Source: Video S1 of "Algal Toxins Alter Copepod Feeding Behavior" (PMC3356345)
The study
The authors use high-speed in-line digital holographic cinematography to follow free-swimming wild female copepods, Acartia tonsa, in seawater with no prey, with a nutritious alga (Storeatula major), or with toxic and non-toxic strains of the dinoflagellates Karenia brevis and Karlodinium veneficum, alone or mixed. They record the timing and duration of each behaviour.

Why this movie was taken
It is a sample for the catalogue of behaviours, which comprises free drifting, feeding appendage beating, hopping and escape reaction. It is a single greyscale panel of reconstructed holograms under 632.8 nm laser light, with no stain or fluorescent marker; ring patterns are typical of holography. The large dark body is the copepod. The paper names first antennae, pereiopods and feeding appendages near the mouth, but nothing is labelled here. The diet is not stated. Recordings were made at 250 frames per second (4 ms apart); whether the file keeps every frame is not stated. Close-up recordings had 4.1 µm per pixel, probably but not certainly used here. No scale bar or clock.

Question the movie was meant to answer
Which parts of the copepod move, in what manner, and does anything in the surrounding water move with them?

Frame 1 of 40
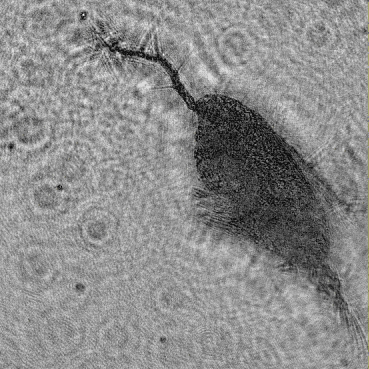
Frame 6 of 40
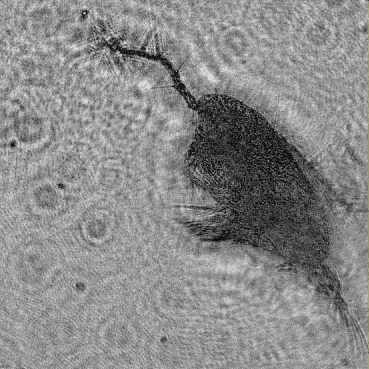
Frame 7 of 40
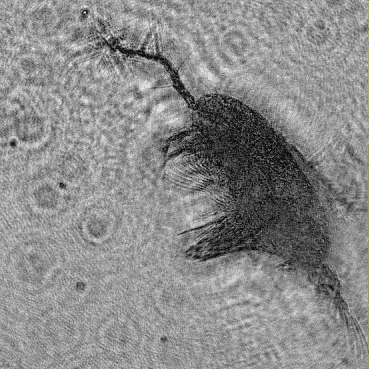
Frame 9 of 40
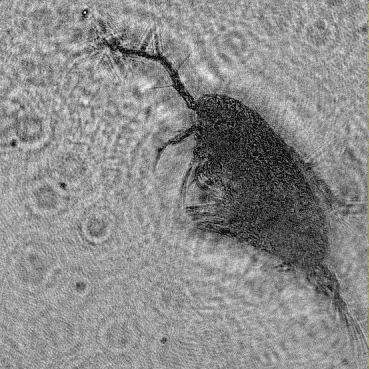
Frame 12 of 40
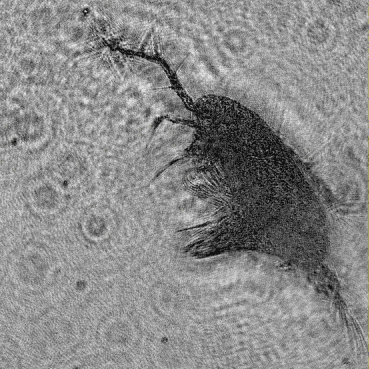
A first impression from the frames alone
A second particle may mark tailward outflow from the feeding limbs. This particle hardly moves before the bout, shifts tailward by a few pixels while the limbs beat, then largely stops that tailward shift once they close. The other small particle further ventral drifts the opposite way, slowly and steadily, throughout. The summary rests the current on one particle approaching the mouth and says distant ones only drift slowly. If real, this gives the discharge side of the current, and inference is that the same tailward water push accounts for the headward ratchet of the trunk. The displacement is small and read by eye.

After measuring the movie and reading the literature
One speck hints at feeding-current outflow
In one movie, one small speck near a copepod's tail stops drifting tailward just as the feeding limbs close, which may mark water leaving the feeding current, but the speck did not start moving when the limbs started and a comparable particle in a second movie did not follow the limbs.

A copepod's mouth limbs draw water in, so water must also leave. The first reader proposed that one small speck, ventral to the tail, marks this exit: still before beating, pushed tailward during it, released when the limbs close.

Two tests that this needs came out against it. The speck shows no change at the start of beating, although the same test detects a simulated start of this size every time; it was already drifting tailward. And in the one other movie where a tail-side particle can be followed across a bout start, S4, the particle slows tailward soon after beating begins and shows no break at the end. The repeat is 0 of 1, with no drift correction in that movie. A third test, depth, cannot be run without the holograms.

What is seen is the end. After removing a shared wobble, probably vibration, the speck's tailward velocity is 0.103±0.033 px/frame before, 0.181±0.007 during and -0.072±0.013 after the bout. The break is at frame 27 (95% range 26-28), where the limbs close. One of seven tracked objects breaks there, none of four background objects does, and the break survives against all four references. A particle drawn to the mouth also nearly stops at limb closure, though its curved path defeats the one-kink fit.

The first reader missed a ventral motion of 4.1 px in the bout, as large as the tailward one, growing smoothly and continuing after the limbs stop. Against three of four references the speck still moves tailward afterwards. The other speck does drift headward throughout, as described.

Feeding-current discharge, at least in part, remains the leading explanation, at about 45%. A swimming cell on a curved path follows at about 35%. The trunk moves headward while the speck moves tailward, as force balance would predict, but nothing here tests that link. The claim covers one particle, one bout and one animal.

The source paper says the limbs generate a flow but measures only cells approaching the mouth; Figure 2a shows this animal without tracks, and Figures 1 and 3 add nothing on flow. The nearest paper opened, on Leptodiaptomus, shows a particle leaving behind a feeding copepod; for Centropages, thrust is the reaction to appendage force, with flow switching within 20 ms. What is left as new is small: a bout-end change in one speck, cause untested. Many passive tracers with known depths and longer rest would settle it.

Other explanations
1. P is a swimming cell on a curved path, and its turn near frame 27 coincides with limb closure (about 35%). For: heading rotates smoothly from tailward to ventral; it already moves before the bout and keeps moving at about 0.19 px/frame raw after it, about 170-195 um/s at 250 fps and 3.5-4.1 um/px, which I judge a plausible swimming speed. Against: the tailward kink is sharper than any polynomial up to order 5. Diet is not stated, so whether P is alive is unknown.
2. Ambient drift plus sinking that changes by chance (about 12%). For: background objects differ from one another by about 0.2 px/frame. Against: none of the four breaks at frames 26-28.
3. Vibration or reconstruction-window drift (about 3%). The wobble occurs equally outside the bout and was removed; the kink survives against 4 of 4 references.
4. Limb diffraction fringes biasing the fit (about 2%). P is a clean speck of stable width and contrast.
5. Towing by the body (about 3%). Wrong sign: the trunk goes headward, P tailward.

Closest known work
Nearest: PMC6882890 (passages opened), free-swimming Leptodiaptomus sicilis: particle tracks near the limbs include a dorsal posterior one moving away at about 1.5 mm/s, with appendage oscillation tied to thrust and feeding current. Same: particles leaving behind a feeding copepod. Differs: species, dorsal rather than ventral region; the passages I read do not treat bout start or stop.
PMC10336373 (passages opened), Centropages: thrust as reaction to the force of head appendages on water; flow switches between sinking and swimming currents within 20 ms. Differs: species, faster swimming, measured flow field.
PMC3356345 (source, passages opened): inflow only.
PMC11567967 (not opened, listing): flow around cruising Euchaeta.
The source's reference 27, flow around a feeding copepod, was not found by search.
Left as new: only a bout-end change in one ventral tail-side particle in Acartia, cause untested.

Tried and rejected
Onset kink for P: not supported, with adequate simulated power. Repeat in S4: not found; its particle is also disturbed when the urosome sweeps at frames 27-34. Beat-locked wobble of P: rejected, since distant objects share it and it continues outside the bout. Window-correlation flow map: whole-pixel vectors dominated by fringes, not used. Front-edge trunk tracking failed. S4 prey and ring tracks lost their targets (minimum correlation 0.14 and 0.44) and were discarded. Not possible here: depth from the original holograms, and more tail-side tracers (only one sharp one).

